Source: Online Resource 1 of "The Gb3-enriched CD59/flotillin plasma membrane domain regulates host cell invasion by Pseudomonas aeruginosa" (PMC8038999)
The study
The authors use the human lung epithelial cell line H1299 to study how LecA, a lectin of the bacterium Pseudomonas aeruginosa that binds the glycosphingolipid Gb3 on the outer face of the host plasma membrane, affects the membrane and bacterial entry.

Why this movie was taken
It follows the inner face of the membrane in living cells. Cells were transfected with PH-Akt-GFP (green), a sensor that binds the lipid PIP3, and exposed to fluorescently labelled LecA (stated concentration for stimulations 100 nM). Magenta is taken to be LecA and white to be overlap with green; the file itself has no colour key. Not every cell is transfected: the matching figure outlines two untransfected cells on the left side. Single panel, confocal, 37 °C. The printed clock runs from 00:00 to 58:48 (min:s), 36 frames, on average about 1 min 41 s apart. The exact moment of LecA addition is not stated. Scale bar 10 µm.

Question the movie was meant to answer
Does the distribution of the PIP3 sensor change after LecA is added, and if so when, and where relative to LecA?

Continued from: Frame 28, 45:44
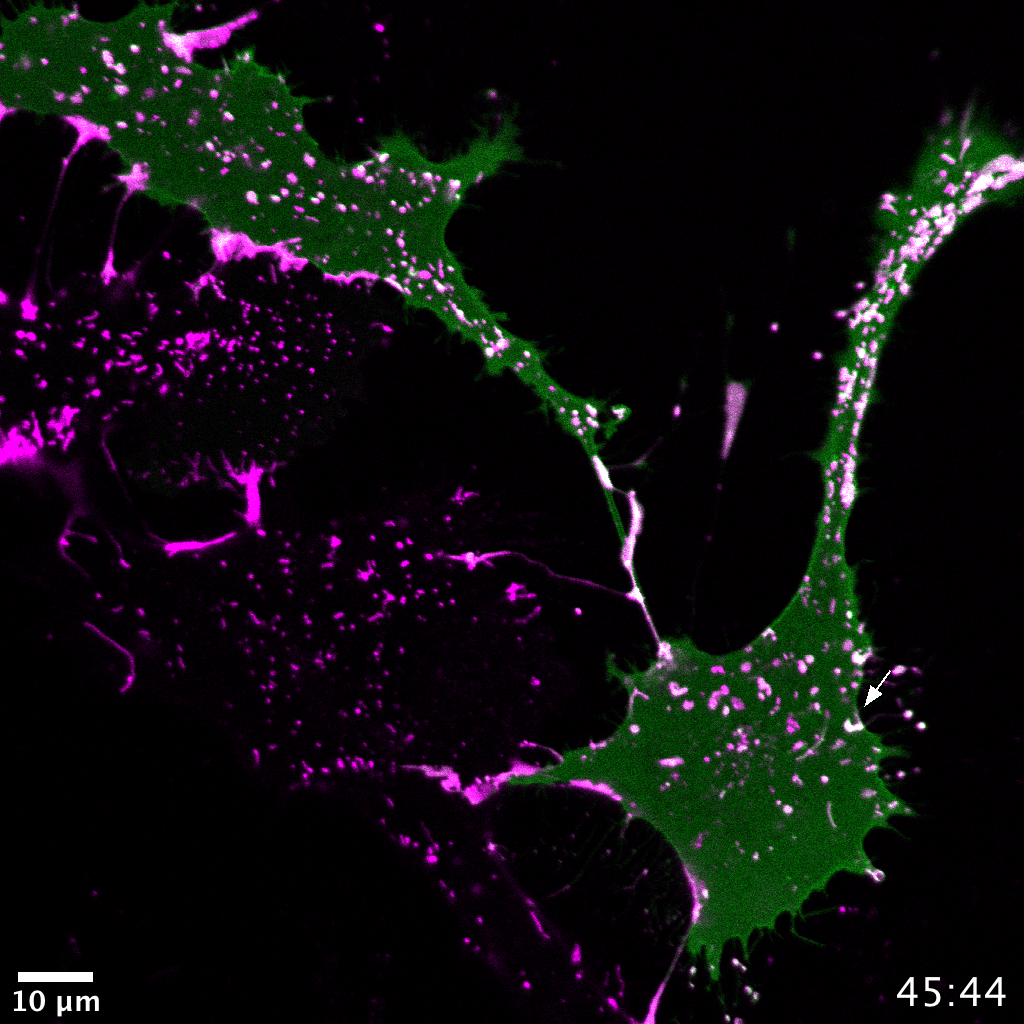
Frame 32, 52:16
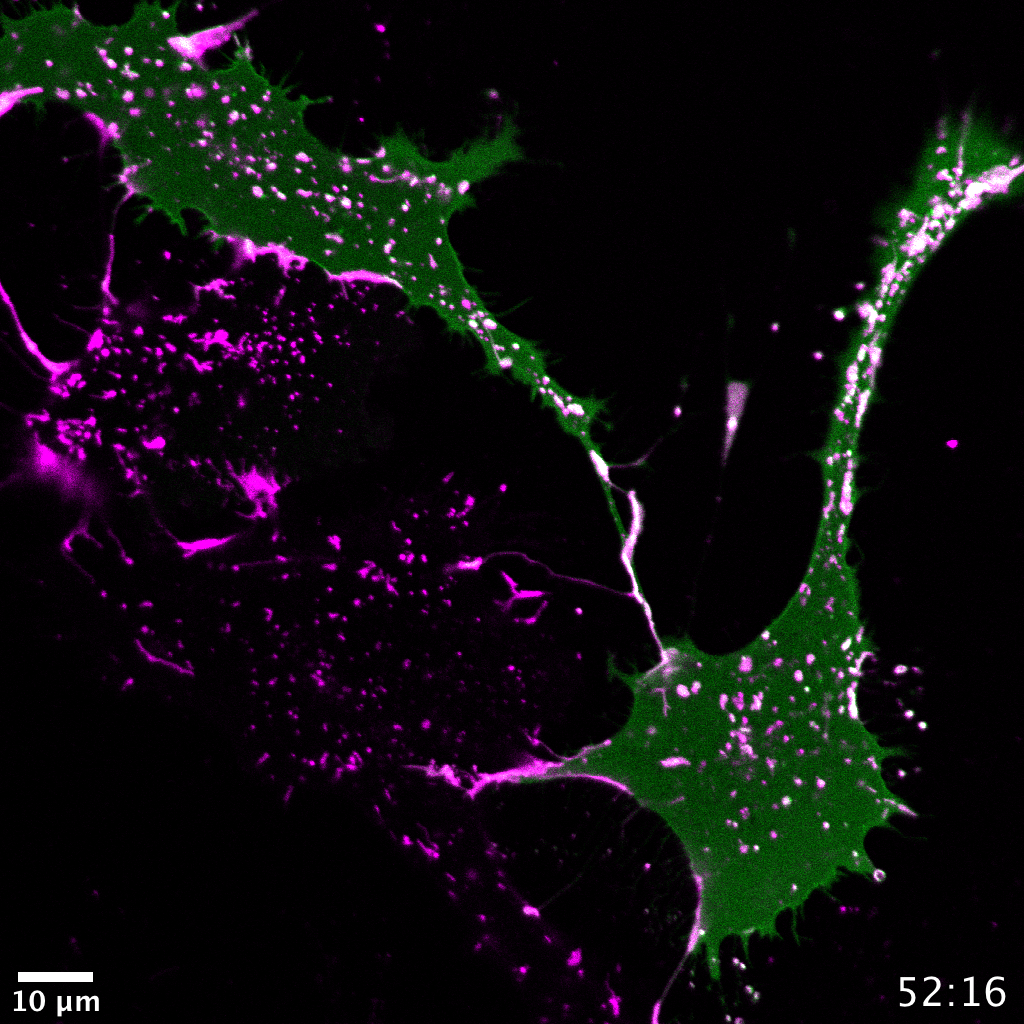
The transfected cells sustain PIP3 at LecA sites while remodelling the membrane that carries them. The arrowed hook straightens by 47:22 into a sensor-rich rod about 6 µm long along the lower cell's margin, which lasts through 52:16 although the arrow is gone. A closed, internalised cup would not be expected to open out like this, so the hook was more likely a flexible fold or ruffle, with continued PI3-kinase activity or stacked membrane keeping it bright. The lower cell's corner ring also persists. The upper cell withdraws its small curled protrusion by 49:00, and sensor-positive clusters there condense into a short rod, suggesting local turnover.

The untransfected neighbours come apart: their thick bridge shortens and detaches by about 49:00, recoiling into a star-shaped knot on the upper one, as a strand under tension would. One strand to the upper cell also disappears, while a thick LecA-rich strand reaches the upper neighbour from the other side. That strand carries sensor, so it probably belongs to a transfected cell. The neighbours' own LecA clusters still show almost none, so strong LecA signal alone does not account for the overlap in transfected cells.

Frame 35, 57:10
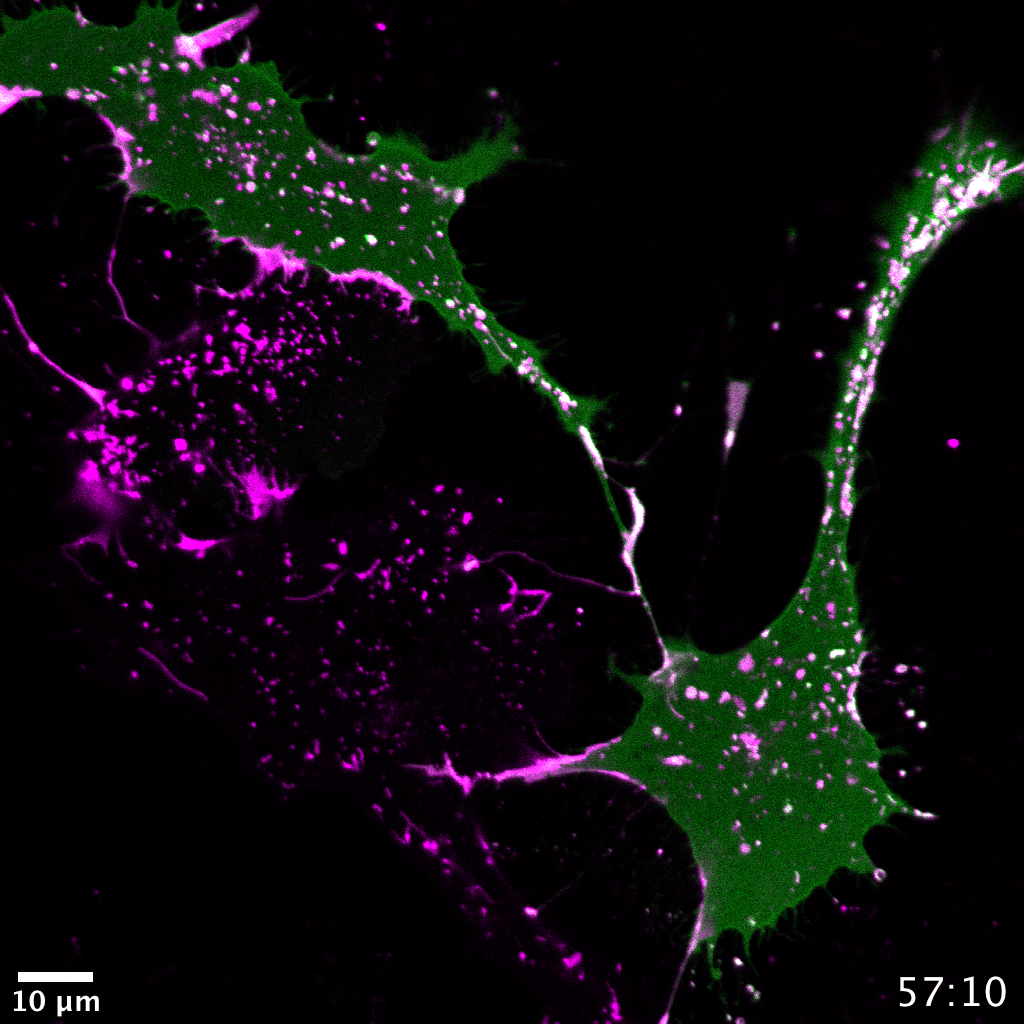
The transfected cells keep PIP3 patchy and tied to LecA nearly an hour into recording, and the balance of sensor to lectin varies from site to site. One cluster in the upper cell body becomes unusually sensor-rich by 55:32, with a cap of sensor on one side that holds little LecA. By 57:10 what is probably the same cluster lies about 4–5 µm farther inward, cap still attached, while nearby clusters remain LecA-dominated. That range fits local PI3-kinase and phosphatase activity better than bleed-through, and the inward step fits uptake. The lower cell retains its sensor-rich margin rod and corner ring, gathers several central clusters into a tighter group, and lengthens a bright-tipped spike. On the connecting process, the thick LecA rod thins toward the lower cell, probably through membrane redistribution or stretching.

At the upper cell's margin, a rod rich in LecA and sensor stands out at 53:54–55:32. By 57:10 a sensor-lined ring about 2 µm wide lies there with LecA at its base, as a curled ruffle or a small cup would look.

The upper untransfected neighbour draws its LecA clusters and strand attachments inward, suggesting partial retraction, while LecA-rich membrane at its border with the upper cell arches into a loop. Its clusters still carry almost no sensor.

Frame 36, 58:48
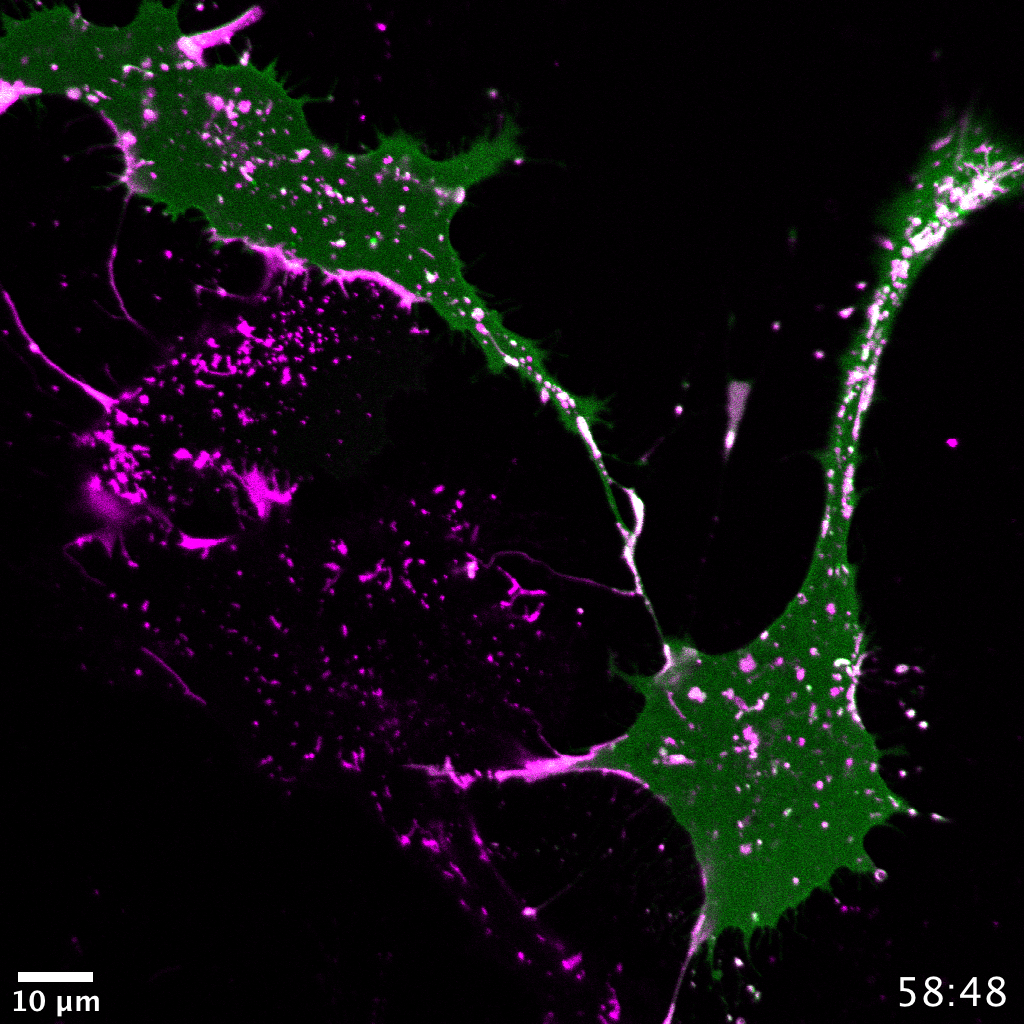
The transfected cells end the recording with PIP3 signalling still local, and individual sites still changing within one frame interval. The unusually sensor-rich cluster in the upper cell body shrinks to a small, sensor-dominated dot with little LecA. LecA and the sensor-marked membrane may be separating, or a fold or endocytic cup may be leaving the plane. The upper cell's margin ring has gone, so it was a brief ruffle or a cup that collapsed or closed; one plane cannot tell which. In the lower cell, a row of separate LecA spots gives way to a branched structure with partial sensor overlap, probably by coalescence or membrane folding; the margin rod and corner ring persist.

The untransfected neighbours rearrange their clusters, still almost without sensor.

Overall, PH-Akt-GFP gathers at selected LecA sites within minutes of LecA appearing and remains there, while much stays cytosolic. Some sensor-rich clusters have moved from the margin inward. Over the same hour the upper cell has lost about a third of its visible area and the lower cell's body about 40%, and retraction packs membrane together. Without a PI3-kinase inhibitor or membrane marker here, PIP3 production is likely but not separated from membrane folding.

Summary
LecA, a tetravalent lectin, binds and probably cross-links Gb3 on the outer leaflet. PI3-kinase makes PIP3 on the inner leaflet and phosphatases such as PTEN remove it; PH-Akt-GFP follows the balance. At 00:00 no LecA was detectable and most sensor was cytosolic, apart from small ruffle-like patches that had mostly gone by 03:16. LecA spots appeared by 03:16 and grew into clusters and rods. By 09:48 the sensor overlapped some of them, first on the process joining the transfected cells and along the long arm, and at the first arrowed margin site from about 08:10. Through 24:30–35:56 sensor-positive sites multiplied over both cell bodies while individual sites grew, shrank or vanished, and some moved inward from the margin. The first arrowed site was lost by 22:52; the arrow from 29:24 marks another, long-lived site about 20 µm away. From 35:56 to 58:48 the response levelled off and stayed local as clusters coarsened and changed shape, with abundant sensor still cytosolic. Meanwhile the upper cell lost about a third of its visible area and the lower cell's body about 40%, leaving LecA-rich sheets and strands, many with faint sensor. Clusters on untransfected neighbours carried almost no sensor. A relay from clustered Gb3 to PI3-kinase is the likely link, but it is not shown directly.

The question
Yes: the sensor goes from mostly diffuse at 00:00 to partly concentrated at LecA sites by 09:48. LecA is first seen by 03:16, so the change follows within minutes, although the unknown addition time prevents an exact delay. Overlap is strongest on the connecting process, the long arm and selected body and margin clusters, and persists through 24:30, 35:56, 52:16 and 58:48. From about 15 minutes on, the typical body cluster holds about 1.5 times the cytosolic sensor signal, and many stay LecA-dominated. The movie answers where and roughly when clearly, but only partly shows that PIP3 itself rises. Nearly sensor-free clusters on untransfected cells argue against bleed-through, but stacked membrane remains possible without a membrane marker or PI3-kinase inhibitor.

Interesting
1. Some sensor-rich clusters leave the margin and move inward. One in the upper cell leaves after 13:04 and travels about 15 µm, with a sensor cap beside the LecA until 29:24 and faintly again at 32:40. Another capped cluster is seen at 55:32–57:10 and is reduced to a sensor-dominated dot by 58:48. Such caps may mark endosomes or closing cups whose PI3-kinase lipids are separate from the LecA. The movement is clear, uptake is not shown. Test with z-stacks, surface quenching of LecA, an endosome marker and a PIP3-binding mutant, with and without PI3-kinase inhibition.

2. Not every sensor-positive LecA site is uptake. The lower cell's corner ring, about 1.7 µm wide, forms by 06:32 on a stalk and stays almost fixed outside the margin to 58:48, as do beads on retraction fibres, while the second arrowed site bends into a hook and opens into a rod. These are probably surface folds or membrane left behind. Moderate confidence. Surface quenching should remove their LecA signal.

3. Both transfected cells retract throughout: the lower cell's tail is already shorter at 03:16, and visible area falls steadily to the end while cytosolic sensor brightens by about a quarter, as a thicker or more compact cell would give. LecA may promote contraction or adhesion, but ordinary motility or light stress could do the same. Retraction is clear, LecA's role is a guess. Compare with untreated imaged cells and Gb3-depleted cells, and cut strands by laser.

